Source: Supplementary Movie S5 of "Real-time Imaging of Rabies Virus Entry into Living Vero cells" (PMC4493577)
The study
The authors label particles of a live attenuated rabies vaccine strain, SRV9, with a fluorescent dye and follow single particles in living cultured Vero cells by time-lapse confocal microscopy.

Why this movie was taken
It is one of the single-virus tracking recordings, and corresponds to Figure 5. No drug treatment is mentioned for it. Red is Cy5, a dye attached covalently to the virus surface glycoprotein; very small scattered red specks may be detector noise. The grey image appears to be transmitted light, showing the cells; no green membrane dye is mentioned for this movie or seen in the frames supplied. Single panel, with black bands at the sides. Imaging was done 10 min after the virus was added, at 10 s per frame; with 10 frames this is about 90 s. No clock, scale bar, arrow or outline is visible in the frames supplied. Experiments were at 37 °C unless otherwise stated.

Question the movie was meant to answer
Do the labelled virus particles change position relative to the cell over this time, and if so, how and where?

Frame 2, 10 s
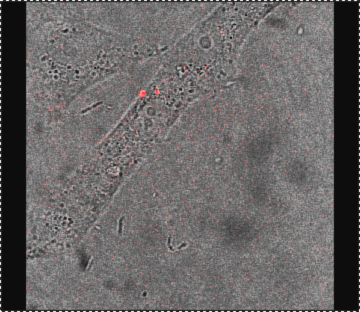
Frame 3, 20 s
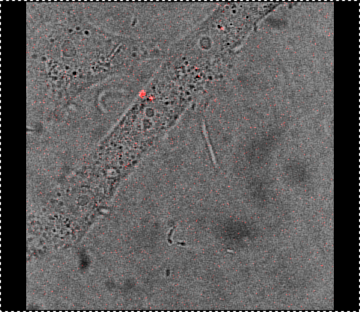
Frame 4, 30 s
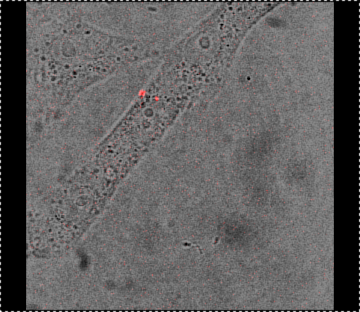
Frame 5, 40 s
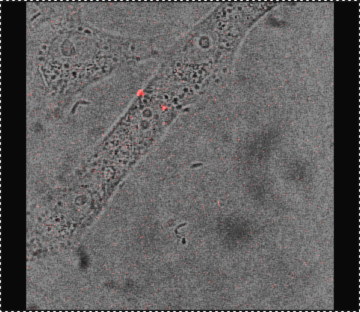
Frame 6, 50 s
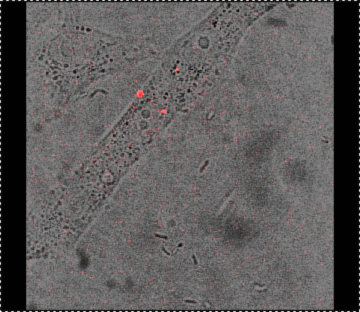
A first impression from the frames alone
One virus signal moves along the margin, turns, runs across the cell and then parks. Seen: between 10 and 40 s the fainter spot first shifts along the cell, then turns inward and crosses toward the far margin, with its longest step between 30 and 40 s. From 50 to 90 s it stays within about a third of a ring-vesicle diameter per step. The cluster and nearby vesicles move much less, and no second similar spot appears. Established: virus-bearing endosomes often move in a stop-and-go way on microtubules. Inference: the crossing is mostly transverse, whereas filaments in a narrow cell often run lengthwise. This could mean transport along a local oblique track, a switch between tracks, or a virion sliding on the upper surface and then being captured. The parking beside the vesicle pair may be chance or may be docking.

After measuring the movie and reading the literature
Virus particle skirts the nucleus, then parks
One labelled rabies vaccine virus spot moves along a cell's edge, turns, passes beside the nucleus and stops there, a path the authors already drew in their Figure 5; the movie's first frame is a copy of its seventh, so its clock is not reliable.

What caused the motion cannot be tested here: this movie has no tubulin, membrane or endosome marker and no drug. What follows describes one spot in one cell.

The first reader saw a Cy5 spot leave the neighbourhood of a fixed cluster, turn, cross a long Vero cell and stop. The pixels bear this out. The spot stands well above background in every frame. Measured against the nucleoli it goes 6.9 px along the cell, turns, then makes a purely transverse 12.2 px step between 30 and 40 s, after which no step exceeds 3.5 px. The long step is 4.9 um, at least 0.49 um/s by the Figure 5 scale bar. Debris barely moves and the cluster shifts at most 1.6 px per step, so drift is excluded.

Two things need correcting. First, the landmark: the 'stacked ring-like vesicles' lie inside the nucleus that the authors outline, so they are nucleoli, and the spot parks at the nuclear edge. The crossing is a detour beside one end of the nucleus: 2 of 3 moving steps are tangential to it. Guidance along the edge is not shown; a circle centred on the spot's arc lies about 5 px off the nucleus, and S6 and S7 gave 0 and 1 steps to test it.

Second, the clock. Frame 1 is a copy of frame 7, down to detector noise (r = 0.995); Figure 5 shows a different 0 s image. Frame 7 also resembles frame 10 most in 6 of 6 patches, so it is probably misplaced, although a nearly equal alternative order exists for the late frames (4.283 against 4.298). Figure 5's 50-70 s panels are movie frames 8-10 (by eye). Frames 2-5 agree in figure and movie, so the path survives; the timing after 40 s does not.

The best explanation is ordinary: a virus-bearing carrier on cytoskeletal tracks reaching the perinuclear area. In untreated S6, 9 of 26 tracks move and then pause, against 0.4 with frames shuffled; in nocodazole S7, 1 of 19. This is one cell each and agrees with the paper. Surface sliding remains possible.

The source paper states that the virus starts at the periphery, moves to the perinuclear region and stays there, and Figure 5 draws the V-shaped track. Its speed plots, from other cells, stop at 0.2 um/s, but rabies virus averages 0.93 um/s in axons. Slow-fast-slow virus motion in Vero cells is published. What is useful is the frame-order caveat and the corrected landmark, not new biology.

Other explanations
1. Virion sliding on the upper cell surface and then captured (about 14%). For: 10 min after addition, no membrane dye or quencher; untested. Against: it ends at the nuclear edge, and 4.9 um in 10 s is fast for surface diffusion (inference).

2. Two particles swapping in and out of focus (about 9%). For: 10 s sampling, one 12 px step, and a second half-bright speck shows that other signals exist. Against: one bright mobile spot per frame, peak 86-106 throughout; the Fig. 5 0 s image continues the path backwards (by eye).

3. Cell or stage drift (below 2%). Debris moves less than 0.6 px and the cluster at most 1.6 px per step from frame 2 on.

4. Docking on paired ring-like vesicles (below 3%). They are nucleoli inside the nucleus; the spot is about 8 um from the nuclear centre.

5. Path made by wrong frame order. Unlikely for frames 2-5, whose order agrees in Fig. 5 and in both leading texture orders. It does affect the 0 s frame and the timing after 40 s.

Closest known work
Nearest: PMC4493577 (source, opened): the same particle and the same plotted path. Left as new: only a speed for the long step, the tangential description (1 particle, 2 steps) and the frame-order fault.

PMC6362069 (opened, passages): PEDV in Vero cells moves slow-fast-slow along GFP microtubules, mean speeds about 0.03-0.1 um/s. Same cell line and pattern; different virus, tracks visible, slower.

PMC4148448 (opened, passages): rabies virus in axons shows stop-and-go motion averaging 0.93 um/s. Same virus species; neurons. Shows 0.49 um/s is ordinary.

PMC2592694 (opened, passages): a dengue particle moves rapidly to the perinuclear region after losing clathrin. Same kind of event, different virus.

PMC4014599 (abstract only): saltatory, bidirectional polyomavirus transport on microtubules.

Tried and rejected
Stage drift as the cause: rejected. Frame 1 as a genuine start: rejected, copy of frame 7. An exact copied first frame in other movies: not found; in S4, S6 and S7 (3/3) frame 1 is most like that movie's own last frame (0.768, 0.611, 0.921) but not identical, so a misplaced late first frame seems an assembly habit (inference). Docking on vesicles: rejected, they are nucleoli. Tangential motion near the nucleus in S6 and S7: too few steps, 0 and 1. S4 track counts: discarded as noise. Linking errors as the source of move-then-pause in S6: rejected, 9 real against 0.4 shuffled. Literature search for a nucleus-skirting virus path: nothing specific, weak evidence because only titles and abstracts are searched.

